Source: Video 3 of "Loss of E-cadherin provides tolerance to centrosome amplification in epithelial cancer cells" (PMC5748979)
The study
The authors induce extra centrosomes in cultured human and mouse cell lines, film or fix the cells in mitosis, and test how E-cadherin, cortical contractility and the motor HSET/KIFC1 affect what happens to those centrosomes.

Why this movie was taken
It is the control (wild-type, E-cadherin-expressing) example for centrosome tracking; a matching movie shows E-cadherin knockout cells. A binucleated MCF10A cell (human mammary epithelium) was made by blocking cytokinesis with dihydrocytochalasin B (20 h, then washed out for 24 h), giving four centrosomes in mitosis. Centrin1-GFP (shown in grey) marks the centrioles, so the bright spots are centrosomes; DNA, spindle and cell outline are not labelled. Green lines are computed centrosome trajectories; whether they show past or upcoming positions is not stated for this movie. Spinning-disk imaging, 35 z-slices 0.5 µm apart, probably shown as a projection, every 40 s. Printed clock (h:min:s) 00:00:00 to 01:08:00. Scale bar 3 µm.

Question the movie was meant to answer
How do individual centrosomes move, and how do the distances between them change over time, in a mitotic cell with extra centrosomes?

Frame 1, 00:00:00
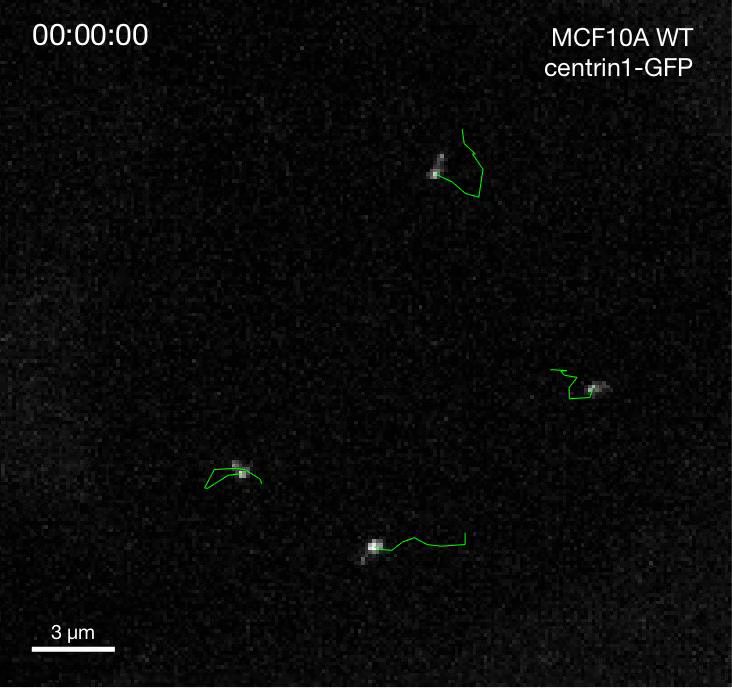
This mammary epithelial cell has entered mitosis with twice its normal centrosome number, because its previous division failed at cytokinesis. Each centrosome is normally a pair of centrioles in pericentriolar material that nucleates microtubules, and two of them organise the two spindle poles. With four, the cell risks a multipolar spindle and chromosome missegregation unless the extras cluster. In other work, the minus-end-directed motor HSET/KIFC1 crosslinks and slides microtubules to draw poles together, while Eg5 pushes them apart and cortical dynein pulls on astral microtubules. Cortical contractility can also bring centrosomes closer, and the study asks how E-cadherin affects this; this cell, with E-cadherin intact, is the reference.

At time zero the four centrosomes are still separate. Centrin1-GFP resolves into two adjacent spots in most of them, as expected for a centriole pair. The two lower centrosomes are the closest neighbours, about 5–6 µm apart, while the other pairings span roughly 10–14 µm; if this is a projection, true distances may be larger. Tracks already drawn at time zero probably preview upcoming movement, but I would not infer direction from them yet. Without DNA or spindle labels, the exact mitotic stage is unknown, and one frame cannot show whether the close pair is converging or separating.

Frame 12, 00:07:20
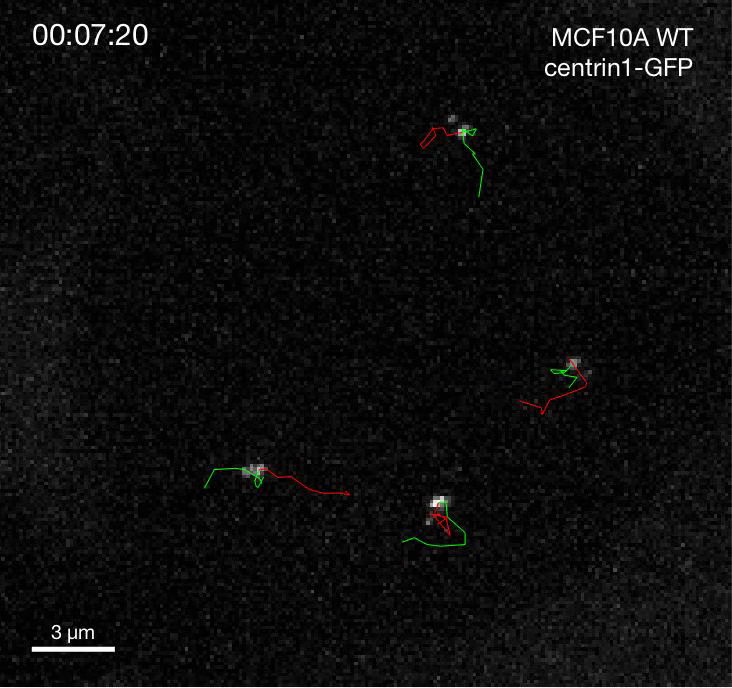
The four centrosomes are moving independently and have not clustered, so the cell still has four separate potential poles. The lower centrosome moves most, travelling about 3 µm away from its left-hand neighbour at 0.7–0.9 µm/min, then turning inward. The left one briefly backs off in the opposite direction, then reverses. Their separation therefore grows from about 5.5 µm to nearly 8 µm before easing to 6.7 µm, so the initially closest pair was not converging. Meanwhile the lower centrosome closes on the right-hand one, from roughly 10 to 7 µm, while the top one ends farther out.

These differing directions argue against simple drift of the whole cell. Changing local forces, probably dynein pulling from the cortex or nuclear surface and Eg5 pushing, could produce such turns, but microtubules and nuclear state are unseen. HSET-driven pairing is not evident yet. The centrosomes followed the lines drawn at time zero, so the tracks do include upcoming positions.

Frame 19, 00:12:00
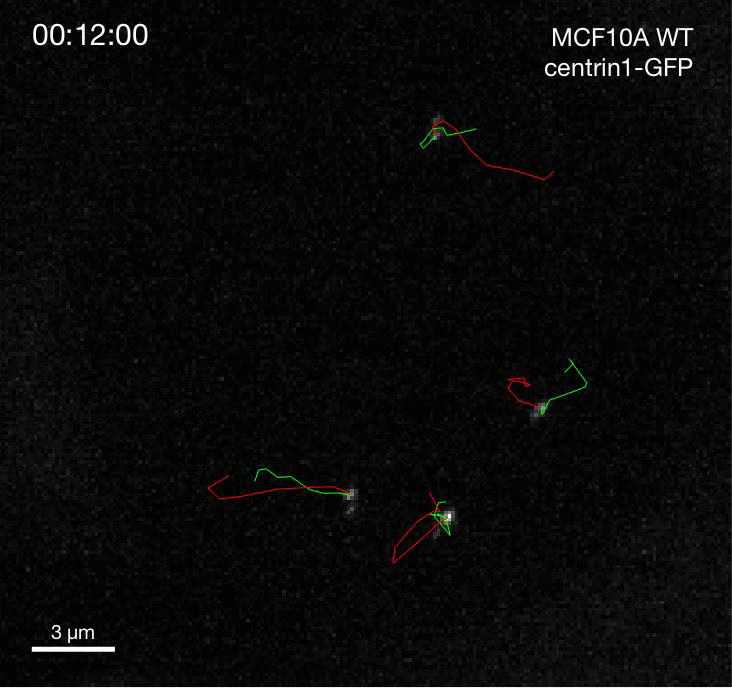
Three of the four centrosomes are now drawing together, but they have not merged into a shared pole. The left one does most of the work: it travels about 3.4 µm toward the lower one, fastest (near 1 µm/min) around 9 to 11 min and then slowing, so their gap shrinks from 6.6 to 3.6 µm. The lower one only jiggles within about 1 µm. The right one first shifts outward, then swings inward, cutting its distance to the lower one from 7 to about 5 µm. The top centrosome stays isolated, 10 to 14 µm from the rest.

One partner moving while the other holds position suggests unequal forces. HSET acting on overlapping microtubules could pull the pair in, with the lower one held by other attachments, but cortical or nuclear dynein could also reel in the left one. The track ahead of the left centrosome doubles back, so this approach is probably transient rather than stable clustering.

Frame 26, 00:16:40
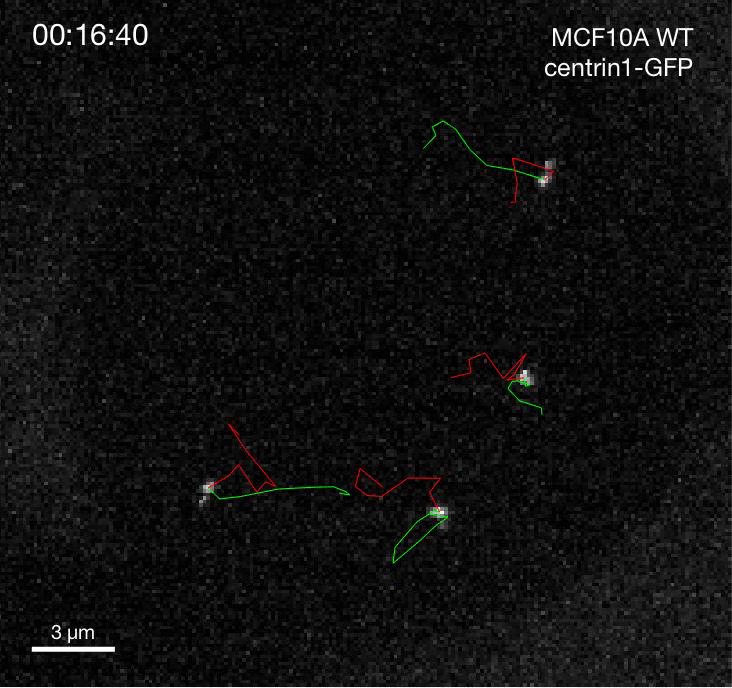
The approach of the left centrosome to the lower one has failed, as its doubled-back track predicted, so the cell has not clustered any pair. The left centrosome stalls until about 13 min, then retreats 5 µm in a nearly straight run, peaking near 2 µm/min before slowing. The lower centrosome at first swings about 2–3 µm roughly the same way, then returns almost to where it began while the left one is still withdrawing. Their gap therefore grows from 3.6 to 8.5 µm, mostly after 14:40.

A directed run that accelerates and then slows fits dynein reeling in the left centrosome's astral microtubules, possibly from the cortex; Eg5 pushing between the pair could also contribute. The early shared direction could reflect a weak link or a common pull, but any link did not hold.

Meanwhile the top centrosome, isolated until now, travels about 4 µm and comes within roughly 7 µm of the right one (from 11 µm), which itself shifts little over 1 µm. Pairings are being exchanged rather than consolidated.

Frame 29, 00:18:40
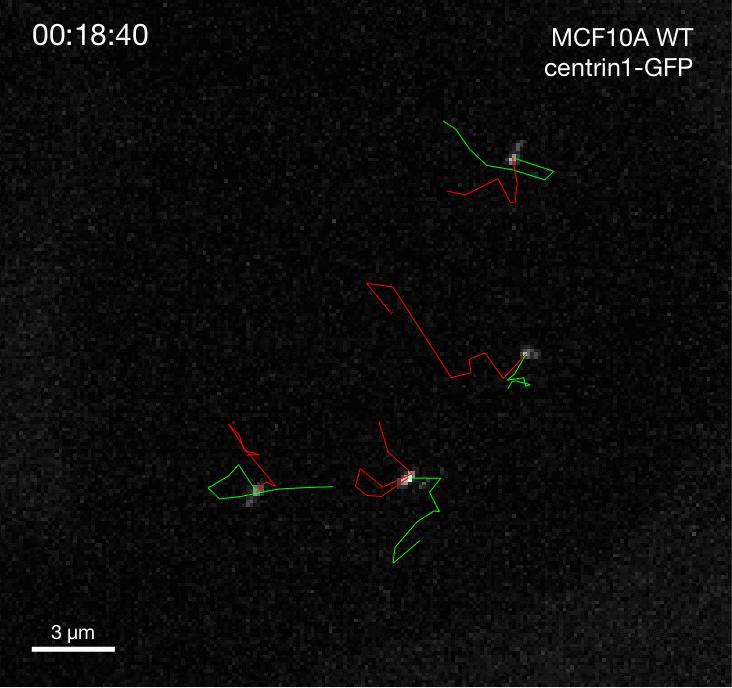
The left and lower centrosomes are approaching each other again, so the last retreat did not commit the left one to a separate site. Their gap closes from about 8.4 to 7.3 µm, pauses until 18:00, then drops to 5.5 µm. Both contribute to that last step, each moving 1.1–1.2 µm in 40 s (about 1.7 µm/min). The lower one had first been nearing the right centrosome, from 5.7 to 4.6 µm. It then turned sharply toward the left one while the right moved away, reopening that gap to 6 µm.

Mutual approach fits an inward force between the pair better than the earlier one-sided movement did, and HSET crosslinking overlapping microtubules is a candidate. Separate dynein pulls could coincide, however, and the tracks ahead turn back, so lasting clustering is doubtful.

The top centrosome makes one jump of about 1.5 µm, near 2 µm/min, yet stays 7–8 µm from the right one. Its two centrioles travel together, so the pair moves as a unit.

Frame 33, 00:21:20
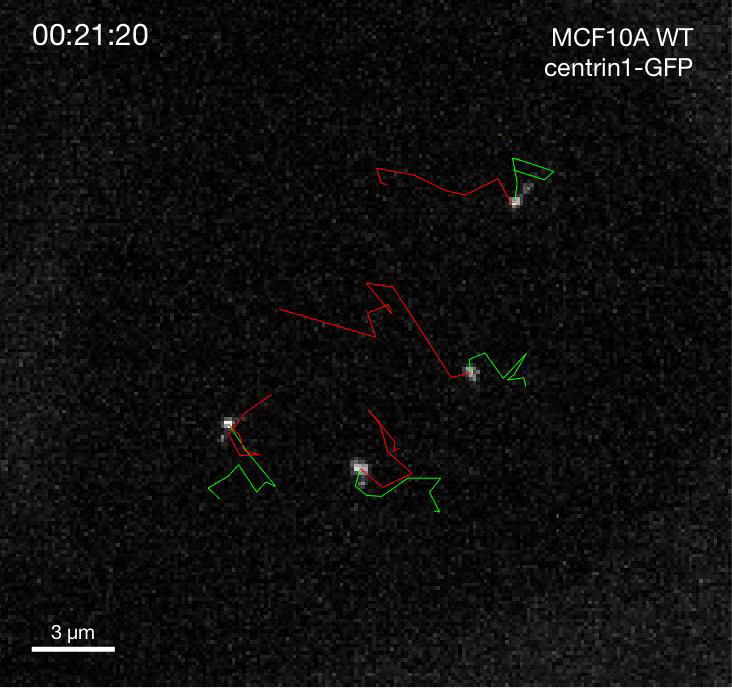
The whole set of four centrosomes is drawing modestly inward, yet no two have joined. All six pairwise distances are smaller than at 18:40: top to left falls from about 15 to 13 µm, left to right from 11 to 9 µm, and lower to right from 6.2 to 5.4 µm.

The left–lower pair first converges to about 3.2 µm by 20:00. The left one then reverses and retreats at roughly 2–2.5 µm/min, reopening the gap to 5 µm. This second failed approach suggests that any HSET crosslinks between them are too few or too short-lived to resist competing pulls, probably from dynein. The right one steps outward by about 1 µm, then jumps back inward about 2.4 µm in 40 s by 20:00 (3.6 µm/min); its track misses the outward step, so I trust the centrin signal there. The top one moves about 1.6 µm toward the others.

Shared inward movement could reflect cortical contraction or strengthening microtubule links, but with neither labelled, and depth possibly lost in projection, it remains tentative.

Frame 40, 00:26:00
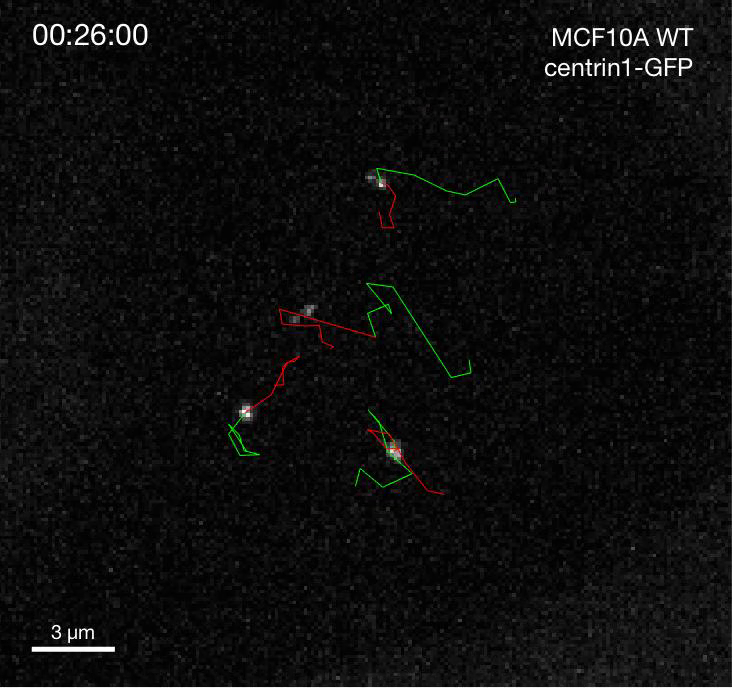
The centrosomes are packing more tightly, but through long runs by two of them rather than a uniform squeeze. The right one crosses about 6.4 µm net and the top one 5 µm, both in broadly the same direction, while the left and lower ones end within 1.5 µm of where they began. The widest gap falls from about 13 to 10 µm, yet left–lower and lower–right widen slightly, which weakens the idea of general contraction.

The right one changes partner. It and the lower one converge to 3.9 µm by 24:00, hold briefly, then part to 5.9 µm as the lower one drops back and the right one bolts toward the left one at about 3 µm/min, cutting that gap from 7.7 to 4.1 µm in 80 s. The left one also turns toward it. Its track again mismatches the centrin signal, so I follow the signal.

Such bursts suggest dynein pulling or HSET capturing a new partner's microtubules; neither is visible. The tracks ahead bring left and right closer, so this pairing may last longer.

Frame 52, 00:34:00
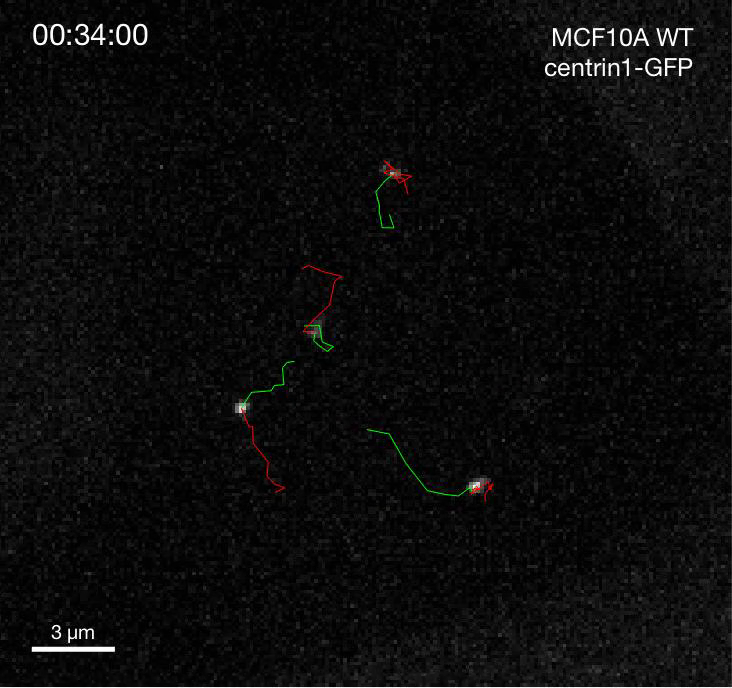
The centrosomes briefly gather and then spread apart again, so this cell reaches its tightest grouping so far without clustering any pair. Until 28:40 all six gaps shrink. The left one covers most of its approach to the former right one by 27:20, at nearly 2 µm/min, and their gap falls from 4.1 to about 1.2 µm. They stay within 2 µm until about 30:00, then part to about 4 µm, so this pairing outlasted earlier ones but still failed. The two do not swap places as they part: the former right one stays nearer the top centrosome and the left one backs away. The lower centrosome leaves after 28:40 in a run of roughly 4.5 µm, peaking near 1.8 µm/min between 29:20 and 30:40 and almost stopping by 32:40. The top one turns outward after 30:00 and ends about 12 µm from the lower one.

The collective inward phase partly revives cortical contraction as a candidate, though HSET-mediated attraction could also contribute. The later spreading fits Eg5 pushing or cortical dynein pulling overcoming weak links. The tracks ahead of the top and lower centrosomes stay compact, so these may be settling as opposing poles, but that is a guess without a spindle label.

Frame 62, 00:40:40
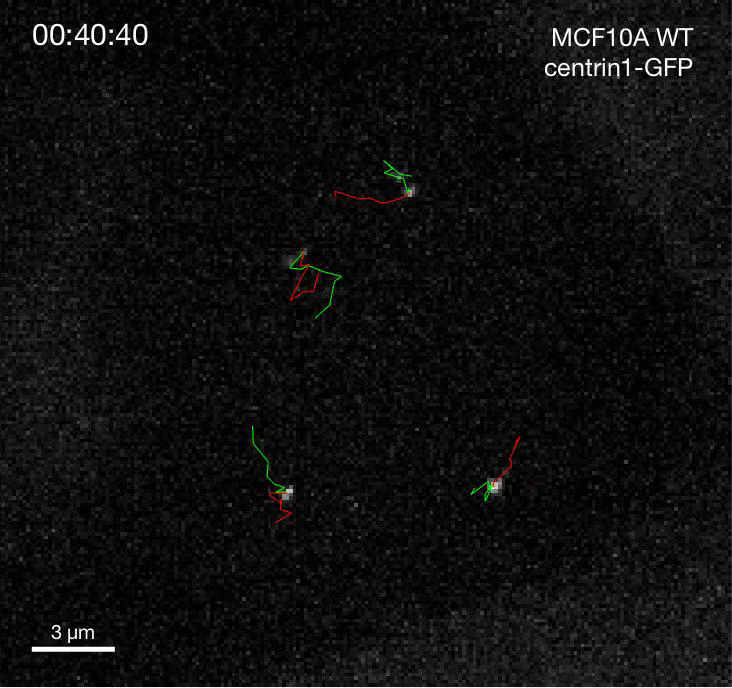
The pair that had lingered together is now driven firmly apart, leaving the four centrosomes as two loose groups of two. The upper member of that pair moves about 2 µm toward the top centrosome, then turns sideways. Its former partner makes a steady run of just over 3 µm the opposite way, at about 0.8 µm/min. Their gap doubles from 3.9 to 7.8 µm by 37:20, then creeps to 8.5 µm as both slow.

Opposed, similarly paced movement fits Eg5 sliding antiparallel microtubules between them, although cortical dynein pulling each outward would look similar. New neighbours result: the upper two close from 6.4 to 4.7 µm and the lower two from 9 to 7.5 µm. This could be an early step toward two shared poles, but neither group has clustered.

The top and lower-right centrosomes shift under 1 µm net, which fits the idea that they were settling. However, the tracks ahead lengthen for both, so this is probably a pause. The top one heads toward its new neighbour, whereas the lower two diverge.

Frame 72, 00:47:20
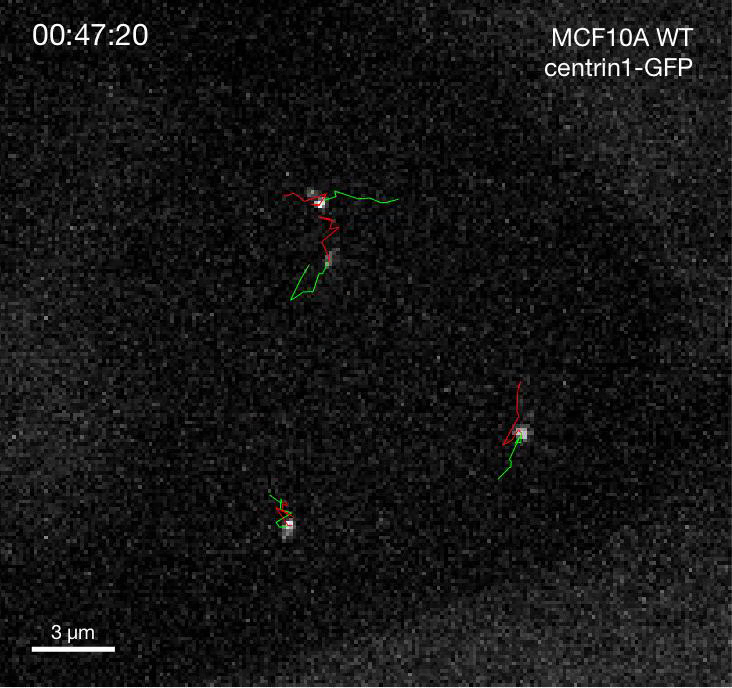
The upper two centrosomes are now moving toward a shared pole while the lower two drift apart, so the cell is shifting from two loose pairs to a roughly triangular arrangement of one close pair and two single centrosomes. The upper pair's gap stays at 4.6 to 4.9 µm until 44:00, as the top centrosome approaches but its neighbour backs away by just over 1 µm. The neighbour then reverses and both contribute, shrinking the gap to 2.1 µm by 47:20.

Sustained mutual approach fits HSET acting on overlapping microtubules once the pair comes within reach, although cortical contraction or separate dynein pulls could also bring them together. The paths ahead keep them close, which favours a lasting association, but they have not merged.

The lower-right centrosome travels about 2 µm, mostly before 45:20, and the lower-left one drifts about 1.3 µm the other way, widening their gap from 7.5 to 9.1 µm. Three separated sites would risk a tripolar spindle if this persisted.

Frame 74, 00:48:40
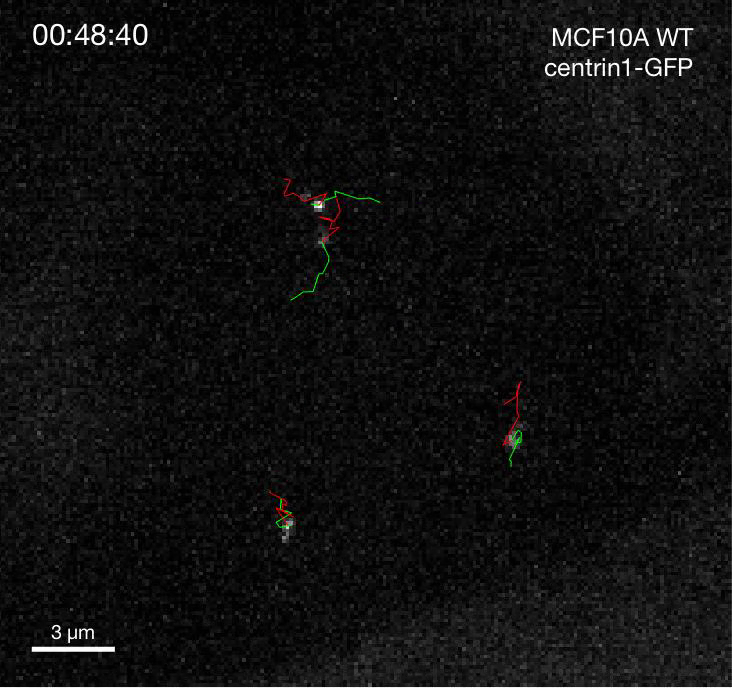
The upper two centrosomes are now closer than any pair except the one that briefly gathered at about 28 min, moving the cell nearer to having one shared pole and two single ones. Their gap holds at 2.1 µm until 48:00, then drops to about 1.2 µm by 48:40. The lower member does nearly all of that step, moving about 0.7 µm (roughly 1 µm/min), while the top one stays within 0.3 µm net.

This one-sided capture fits HSET sliding the mover's microtubules along those of a better-anchored partner, though dynein could also pull it upward. The paths ahead keep them within about 2 µm, so the pair should persist, but the centriole signals remain separate and a similar approach failed earlier.

The lower-left centrosome barely moves and the lower-right one shifts about 0.4 µm toward it, leaving them 8.7 µm apart. Their widening has therefore paused, so the spreading seen just before was not a steady separation.

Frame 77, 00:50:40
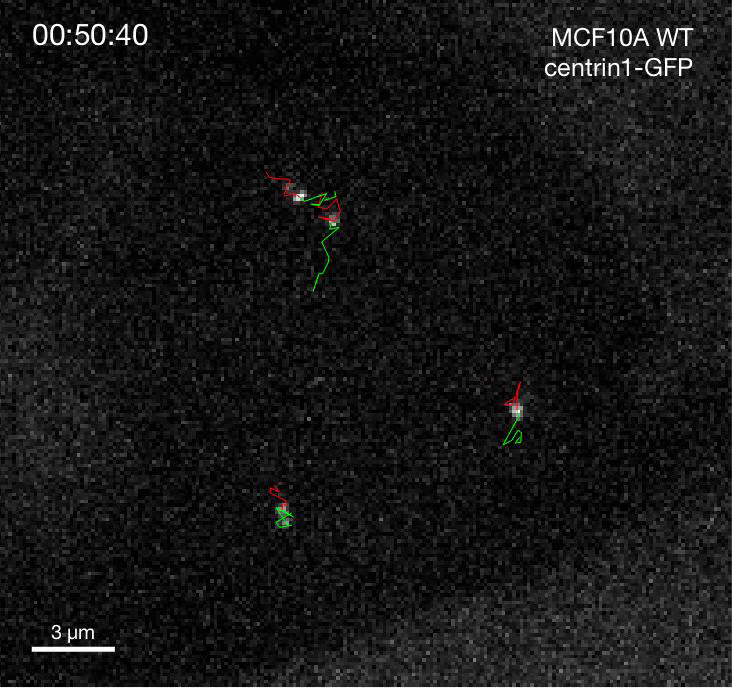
The upper two centrosomes now hold together as a pair without merging, and the other two remain single, so three potential poles persist. The pair's gap stays near 1.3 µm until 49:20, then eases to about 1.5 µm by 50:40, hardly more than the tracking scatter. Both members first step 0.5 to 0.8 µm in the same direction, then both shift back sideways, the top one about three times farther. Staying close while each moves suggests a loose link, such as HSET-crosslinked microtubules that tether without pulling the centrosomes fully together; a shared dynein pull could also produce this. The paths ahead keep them within roughly 2 µm.

The lower-right centrosome makes one run of about 1.2 µm by 50:00, near 1.8 µm/min, toward the level of the upper pair, then almost stops. The lower-left one only jiggles. These differing movements argue against whole-cell drift, and the lower two stay about 9 µm apart, with no sign of clustering.

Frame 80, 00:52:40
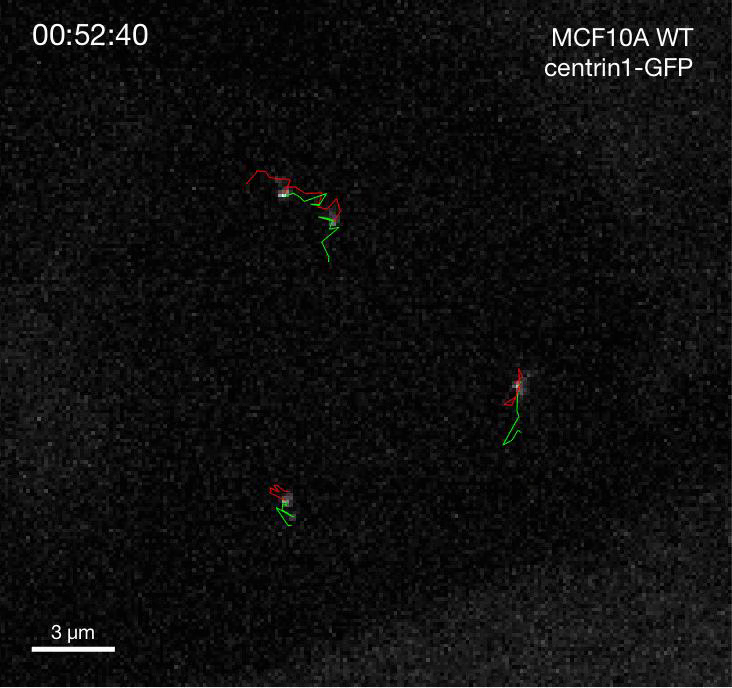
The upper pair is loosening rather than consolidating, so its link still lets the two centrosomes move separately. Their gap narrows to about 1.2 µm at 51:20 as the lower member steps about 0.5 µm toward its partner, but that step is fully reversed by 52:00. Meanwhile the top one edges outward about 0.6 µm, and the gap reaches 2.0 µm. This looks like a weak tether, perhaps HSET-crosslinked microtubules, stretched by dynein pulling on the top one or Eg5 pushing between them. The paths ahead take the lower member along the top one's route, so I expect it to follow.

The lower-right centrosome resumes its run, so its earlier near-stop was only a pause. It moves about 0.7 µm by 51:20 (near 1 µm/min), then stalls, bringing it from 9.6 to 9.0 µm from the pair's nearer member. The lower-left one shifts about 0.5 µm broadly the same way, keeping the lower two about 9.3 µm apart. Three potential poles therefore remain.

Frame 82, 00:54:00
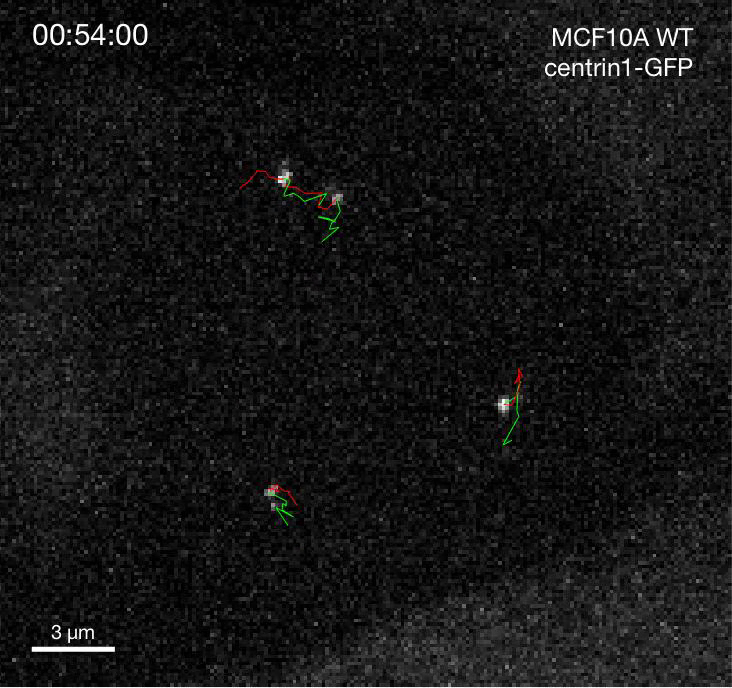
The upper pair is now moving as a unit, so the loosening I described has stopped short of separation. Both members shift in the same direction, away from the lower two centrosomes: the top one by about 0.5 µm, mostly before 53:20, and its partner by about 0.7 µm. Their gap stays at 2.0 µm throughout. Joint movement at a constant spacing supports a tether, such as HSET-crosslinked microtubules, that transmits force without drawing the pair together, although a common dynein pull would look similar. The partner's path ahead still follows the top one's, as expected if the link holds.

The lower-right centrosome reverses its earlier run toward the pair's level. It backs off about 0.4 µm, then turns inward for another 0.6 µm, putting it 9.6 µm from the pair's nearer member, up from 9.0. The lower-left one steps about 0.6 µm outward by 53:20 and stops. The lower two remain about 9 µm apart, so the cell still has one loose pair and two singles.

